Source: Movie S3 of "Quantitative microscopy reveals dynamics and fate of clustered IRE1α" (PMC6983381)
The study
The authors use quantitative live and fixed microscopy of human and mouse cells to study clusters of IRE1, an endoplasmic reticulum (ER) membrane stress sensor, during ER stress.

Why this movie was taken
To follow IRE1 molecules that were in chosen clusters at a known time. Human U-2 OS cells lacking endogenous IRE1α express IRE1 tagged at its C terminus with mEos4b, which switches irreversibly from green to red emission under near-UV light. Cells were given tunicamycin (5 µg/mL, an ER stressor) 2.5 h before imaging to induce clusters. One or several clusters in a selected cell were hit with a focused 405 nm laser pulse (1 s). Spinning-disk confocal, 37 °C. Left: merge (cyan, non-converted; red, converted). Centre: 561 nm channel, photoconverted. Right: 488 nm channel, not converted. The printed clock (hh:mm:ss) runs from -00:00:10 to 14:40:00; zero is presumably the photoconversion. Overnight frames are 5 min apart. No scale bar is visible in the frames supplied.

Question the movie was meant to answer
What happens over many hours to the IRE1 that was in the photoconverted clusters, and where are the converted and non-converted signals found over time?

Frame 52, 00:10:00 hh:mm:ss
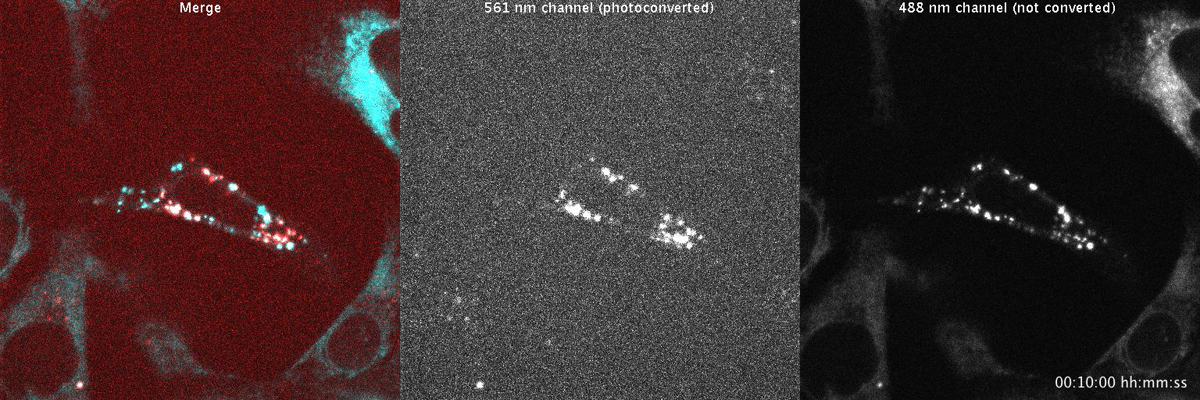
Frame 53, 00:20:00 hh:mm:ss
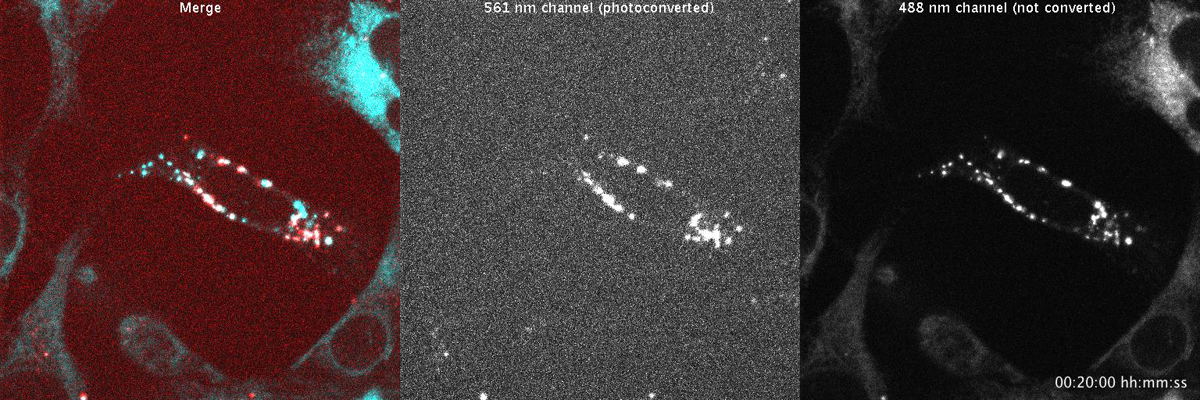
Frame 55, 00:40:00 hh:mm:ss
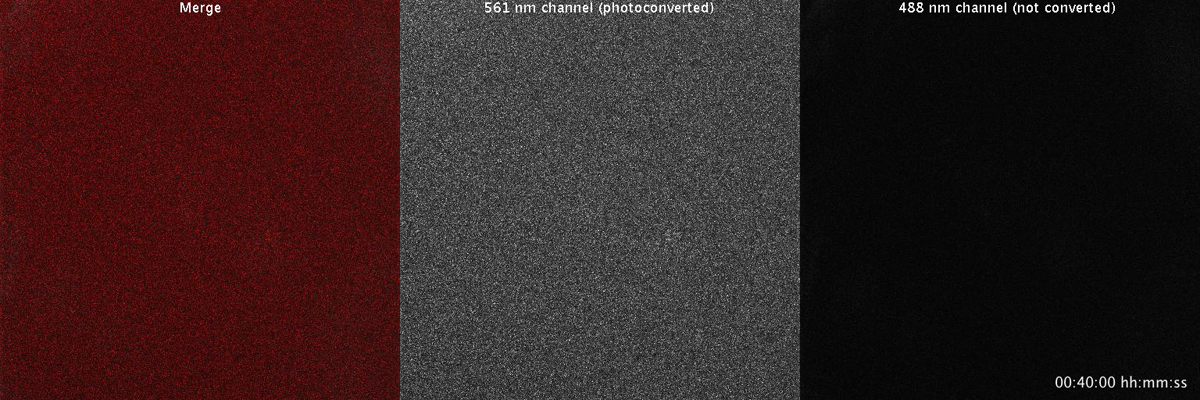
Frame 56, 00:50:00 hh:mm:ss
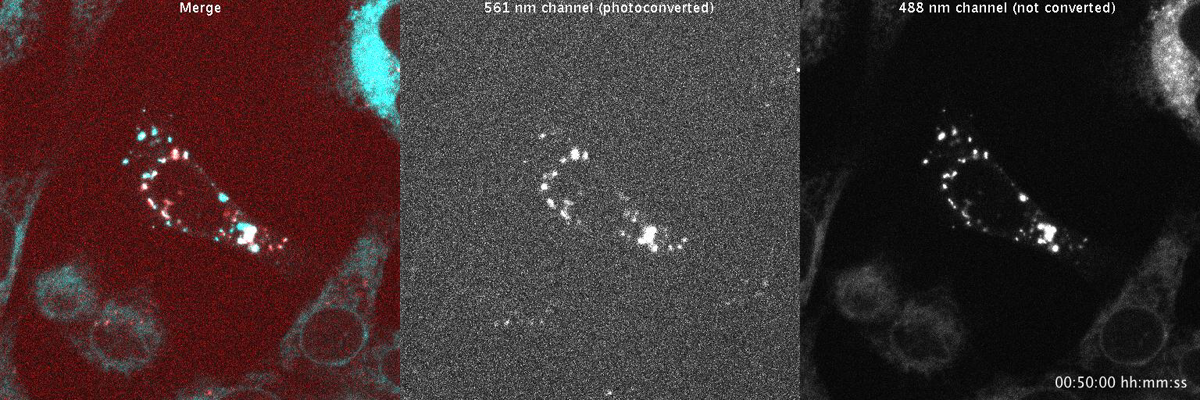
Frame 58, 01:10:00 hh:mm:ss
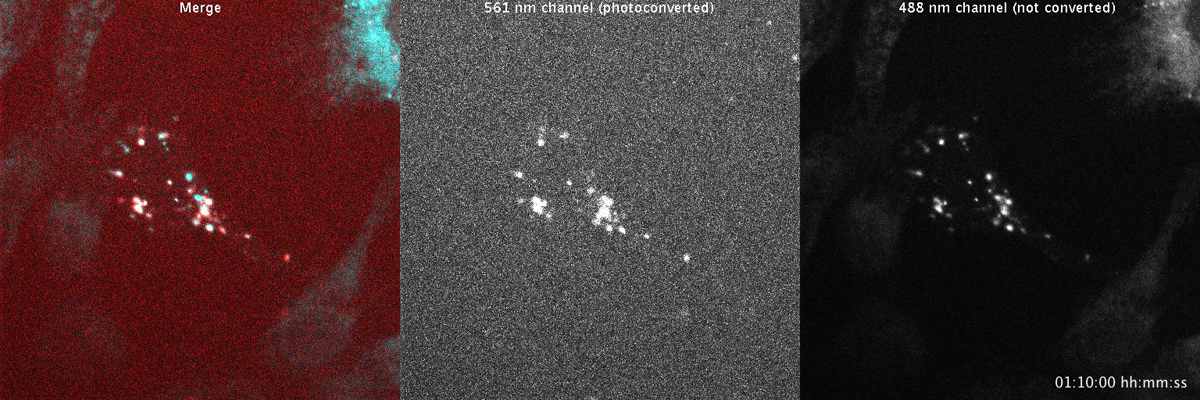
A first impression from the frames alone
Cluster compositions converge before dissolution. Frames: at zero and 00:50 clusters range from nearly all converted to nearly all unconverted, even when touching. By 03:30 nearly all bright clusters carry similar mixtures. Inference: molecules or whole clusters mixed over hours while the clusters remained, through slow exchange with the ER, fusion, or addition of new IRE1. Exchange should shift clusters gradually, including isolated ones; fusion should shift them in jumps upon contact. This implies that a cluster outlives the residence of many of its molecules.

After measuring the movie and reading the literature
Marked and unmarked IRE1 clusters grow alike
In the one cell filmed, clusters of a stress sensor that began clearly marked or unmarked had become much more alike after three and a half hours; fusion of clusters probably contributes, but the cause was not tested.

Under ER stress, overexpressed IRE1 gathers into bright clusters. Here some were turned from green to red, and the question is whether they stay distinct until they dissolve. The first reader saw them become alike by 3.5 hours and inferred molecular exchange.

The tests that would settle the cause cannot be run: raw stacks, minute-scale tracking of clusters that never touch, a block on protein synthesis, and a second two-colour movie. Everything below is one cell.

The convergence from start to end is real. I measured red/green only in unsaturated pixels. At time zero 13 of 42 clusters lay within a factor of two of the mean, at 210 min 29 of 31, while the spread among brighter clusters fell from 1.66 to 0.42 log2 units. Synthetic clusters show that clipping and crowding do not produce this. But it was not a steady drift: between 50 and 170 min no trend is established, and the clearest late narrowing falls at about 190-210 min. Some differences remain.

The mechanism is open. One green and one red cluster on the left nuclear edge appear to become a single object of intermediate ratio by 190 min, and bright clusters become fewer, both fitting fusion. One tracked red cluster more than doubled its green between 120 and 160 min without losing red; a second, mixed cluster changed no more than bleaching would cause. Simulated fusion rarely reaches the late spread if 8 or more clusters remain, but does in 17% of runs with 6, so fusion alone is disfavoured, not excluded. Clusters isolated within a frame also converge, which is compatible with exchange or with earlier fusion. Early dissolution may add to the last step.

The claim that a cluster outlives the residence of many molecules is not tested here. Displayed red fell to about 0.72, where published bleaching predicts about 0.63, but clipping makes that total unreliable, so exit of molecules is neither shown nor ruled out.

The source paper partly covers this. It reports 140 of 155 clusters keeping their colour, with fusions giving two-colour clusters, and shows this cell at 160 min as largely demixed. My measurement agrees that the colours were still spread then. What the figure does not show is that they narrowed within the next hour, and that its two arrowed clusters appear to join. In vitro, IRE1 lumenal-domain clusters also fuse yet barely exchange. The new part is therefore small: a late narrowing, measured in one cell, of a kind the authors already described.

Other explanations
A. Slow two-way exchange through the ER (first reader). For: spread also falls among clusters isolated within a frame, SD 1.76 (n=16, 10-30 min), 1.17 (21), 1.13 (19), 0.68 (16), 0.53 (14, 210-240), though being isolated in a frame does not mean never fused; B3 drifts from about -1.4 to -1.15 at 160-230 min. Against: B1 shows little net change for 80 min; FRAP recovers only a few percent, although over minutes rather than hours. About 20%.

B. Early dissolution with re-trapping. For: the sharpest narrowing is at 190-210 min. Against: haze between clusters did not rise clearly to 230 min, on few, noisy pixels. In Fig. S7C one cell has its last pre-dissolution frame at 220 min and no clusters by 280; that timing resembles this cell, but the match is my inference. About 15%.

C. Clusters entering or leaving the focal plane. Could create the swings between 20 and 60 min and around 200 min; four late frames in a row staying narrow argue against it as the whole cause. About 5%.

D. Saturation, noise or overlap: rejected as the main cause by synthetic control. Uniform bleaching shifts every log ratio equally and cannot narrow the spread; an untargeted neighbour shows no consistent red gain. Under 5%.

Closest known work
PMC6983381 (source, opened in passages) is nearest: same movie, reports two-colour clusters by fusion, a largely immobile core and colour retention in 140 of 155 clusters. What is left as new is only the per-cluster measurement in this one cell and the narrowing at about 190-210 min, after the frame the figure shows.

PMC11480506 (opened in passages): lumenal-domain clusters on bilayers fuse but do not recover in FRAP over 300 s apart from slight peripheral gain. Same pairing of fusion and little exchange; differs in being in vitro, one colour, minutes.

PMC9217129 (opened in passages): endogenous-level IRE1 forms no large clusters in U-2 OS, so this may apply only to overexpressed IRE1.

PMC12330662 (opened in passages): light-driven IRE1 clusters form and dissolve; no composition measurement in the passages read.

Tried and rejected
- Fixed-aperture intensities: pulled toward equal colours by clipping.
- First tracking: jumped between neighbours for O1 at 100 and 180 min; redone with watershed labels.
- B2: ratio too noisy (-1.1 to -2.4; two snaps over 7 px) to show a trend.
- B4: 69-min-step identity failed at frame 69 (snap 14.8 px off), so no trend is claimed.
- First synthetic control crashed; rerun in a check.
- First fusion simulation stopped at 15 clusters; extending it to 6 weakened the case against fusion alone.
- A gradual trend over 50-170 min: not supported.
- Clipped totals of the top converted patch at 0 and 10 min and haze from 240 min: not usable.
- Isolated versus touching clusters at time zero: only 2 isolated, not testable.
- Searches found no other photoconversion study of IRE1 clusters.

